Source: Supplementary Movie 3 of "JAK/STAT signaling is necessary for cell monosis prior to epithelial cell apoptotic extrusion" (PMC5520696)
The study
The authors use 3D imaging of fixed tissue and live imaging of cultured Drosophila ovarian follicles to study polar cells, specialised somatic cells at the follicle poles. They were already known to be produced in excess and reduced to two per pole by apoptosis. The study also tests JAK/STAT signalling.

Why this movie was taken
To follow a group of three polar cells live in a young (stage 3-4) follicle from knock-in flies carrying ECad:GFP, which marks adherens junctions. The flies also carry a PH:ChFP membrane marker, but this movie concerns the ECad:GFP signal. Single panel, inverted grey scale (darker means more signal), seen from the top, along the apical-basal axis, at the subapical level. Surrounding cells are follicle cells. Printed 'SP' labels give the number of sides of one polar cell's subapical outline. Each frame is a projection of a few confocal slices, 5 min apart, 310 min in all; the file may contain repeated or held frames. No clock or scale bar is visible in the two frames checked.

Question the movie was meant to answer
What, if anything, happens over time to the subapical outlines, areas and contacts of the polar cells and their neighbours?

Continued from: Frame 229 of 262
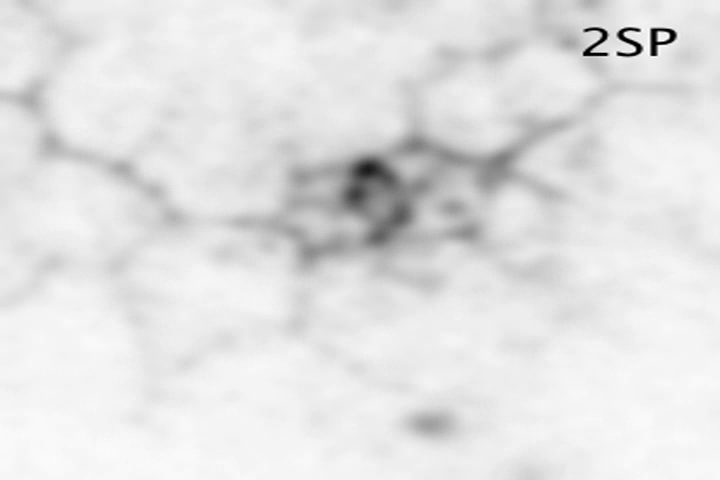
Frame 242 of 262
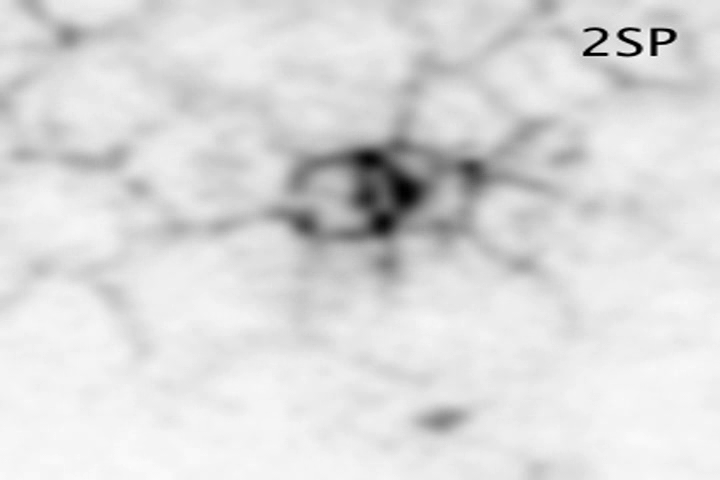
The middle polar cell draws its apex almost shut for a moment within roughly 15 minutes while its two sisters still enclose it, and the score stays at two. Its ECad belt first fades to a narrow slit, then becomes a dense cluster of patches around tiny openings, enclosing about half the previous area. One time point later the opening has largely recovered, with a thick mass of ECad along the outer-corner sister's border. A shrinking belt could crowd cadherin this way, probably under actomyosin tension. Follicle cell junctions also strengthen, so optical level contributes, but the polar cells' belt gains more. This weakens my suggestion that ECad was being removed; clustering fits better.

The sister opposite the thick mass now has a broad, clearly outlined apex, so these cells remain well anchored as the middle one narrows. Meanwhile the vertex where the outer-corner sister meets the large and second follicle cells has moved closer to the middle cell, so that sister's border with the large follicle cell is shortening. An ECad-rich tail extends from the middle cell's far end between the follicle cells, then shrinks to a spot; it may be a follicle cell junction or tilted membrane. Apoptosis is not visible.

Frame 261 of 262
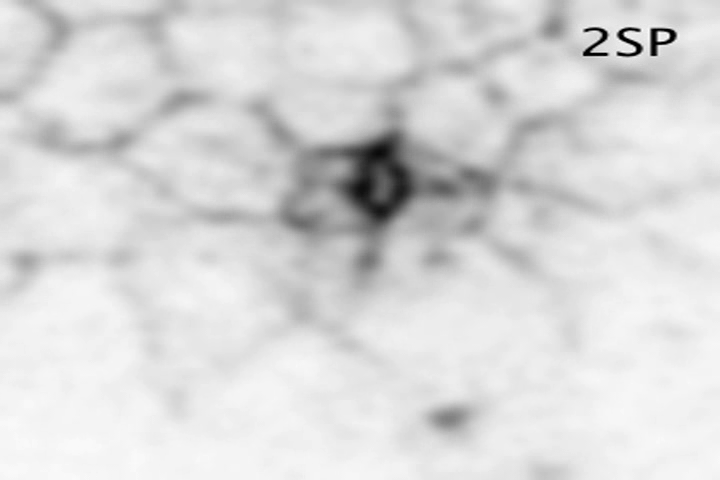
The middle polar cell ends the movie enclosed by its two sisters, with a small apex that is still open. Over roughly 20 minutes the space it encloses barely changes while its belt reorganises: separate ECad patches become a horseshoe with a gap on one side, then a closed oval ring, and finally a thicker ring. The gap heals within one time point, so it probably reflected clustering or optical level, not junction disassembly.

The outer-corner sister has meanwhile almost lost its border with the large follicle cell: the vertex it shares with the large and second follicle cells has closed in on the end of the ring. A dense ECad wedge now joins the ring to that vertex, as expected if the sisters have sealed a short junction there, though this is not fully resolved. The tail at the other end returns, so it is recurrent.

Overall, the cell goes from four contacts to three to two without regaining any, while its area falls, with large fluctuations, to about two-fifths of its starting size and ECad crowds around it. Actomyosin tension or pulling by the sisters could drive this; neither is labelled. Stepwise enclosure fits preparation for elimination, but full closure and apoptosis are not seen.

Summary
Polar cells are signalling cells within the follicular epithelium. They are produced in excess, and each pole keeps two. Here three are bound by E-cadherin junctions, and the middle one is gradually cut off from the follicle cells by its sisters. The file holds 62 evenly spaced acquisitions, 5 min apart.

For 150 min the middle cell keeps four contacts, probably two sisters and two follicle cells. Its apex narrows by about two-fifths in the first 45 min, stays small, then reopens by about 135 min to nearly its first size. The score falls to three at about 150 min, as the outer-corner follicle cell is probably separated from it and the apex halves. It falls to two at about 215 min, as the sisters probably meet beside the large follicle cell. No contact is regained.

At the end the apex is about two-fifths of its first size, after repeated narrowing and partial reopening, and ECad crowds around it. Actomyosin tension or pulling by the sisters could drive this, but neither is tested. The apex is still open, with no visible apoptosis.

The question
The movie answers the question partly. One polar cell's subapical outline loses sides stepwise, from four (frames 1-125) to three (126-181) to two (182-262), while its sisters come to surround it. The counts are the authors' printed labels. The outlines support them, although the shortest junctions are unresolved.

Its area falls overall, but not steadily: the typical area is about a quarter smaller with three contacts, and about a third smaller with two, than with four. The apex is wide just before the first contact is lost (frame 113) and briefly wide again after the second (frame 199). Optical level affects these values. Among the neighbours, the outer-corner sister first gains a border with the large follicle cell (by frame 165), which then shortens almost to nothing by the end. Both sisters keep open apices. The movie does not show complete closure or death, or establish that enclosure causes elimination.

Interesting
1. The apex narrows and reopens while lost contacts stay lost. Contact loss may act as a ratchet on a fluctuating cortex. Confidence is moderate for the contacts and low for true pulses: follicle cells in young follicles pulse apically, driven by myosin, with each pulse lasting about three minutes (PMC5805408), too fast for 5-min sampling, and optical level shifts. Faster full-depth imaging with a myosin reporter, plus laser cuts of individual junctions, would test this.

2. ECad around the shrinking apex becomes about one and a half times denser, sometimes mainly along one sister's border, while the total along the belt changes much less. This favours shortening junctions crowding existing cadherin, although the sisters may also strengthen their grip. I am fairly sure of the late enrichment, less so of the asymmetry, since membranes may overlap. E-cadherin in the follicle cells is itself needed for surplus polar cells to be lost (PMC9473917), so ECad knockdown in single polar cells and in follicle cells, with photobleaching, would separate these.

3. The enclosed cell is the middle one, with sisters on both sides. In the paper's Movie 4, too, the cell lying between two sisters breaks into fragments and two remain. Position might bias which cell is lost, or a cell already fated to die might be drawn inward. The legends for the paper's Movies 6 and 7 report the death protein Hid only in fully enveloped, apically detached cells, and remodelling blocked early when JAK/STAT is reduced, which suggests that enclosure comes first. Tracking many groups live with a caspase reporter, with and without JAK/STAT signalling, would test the order directly.

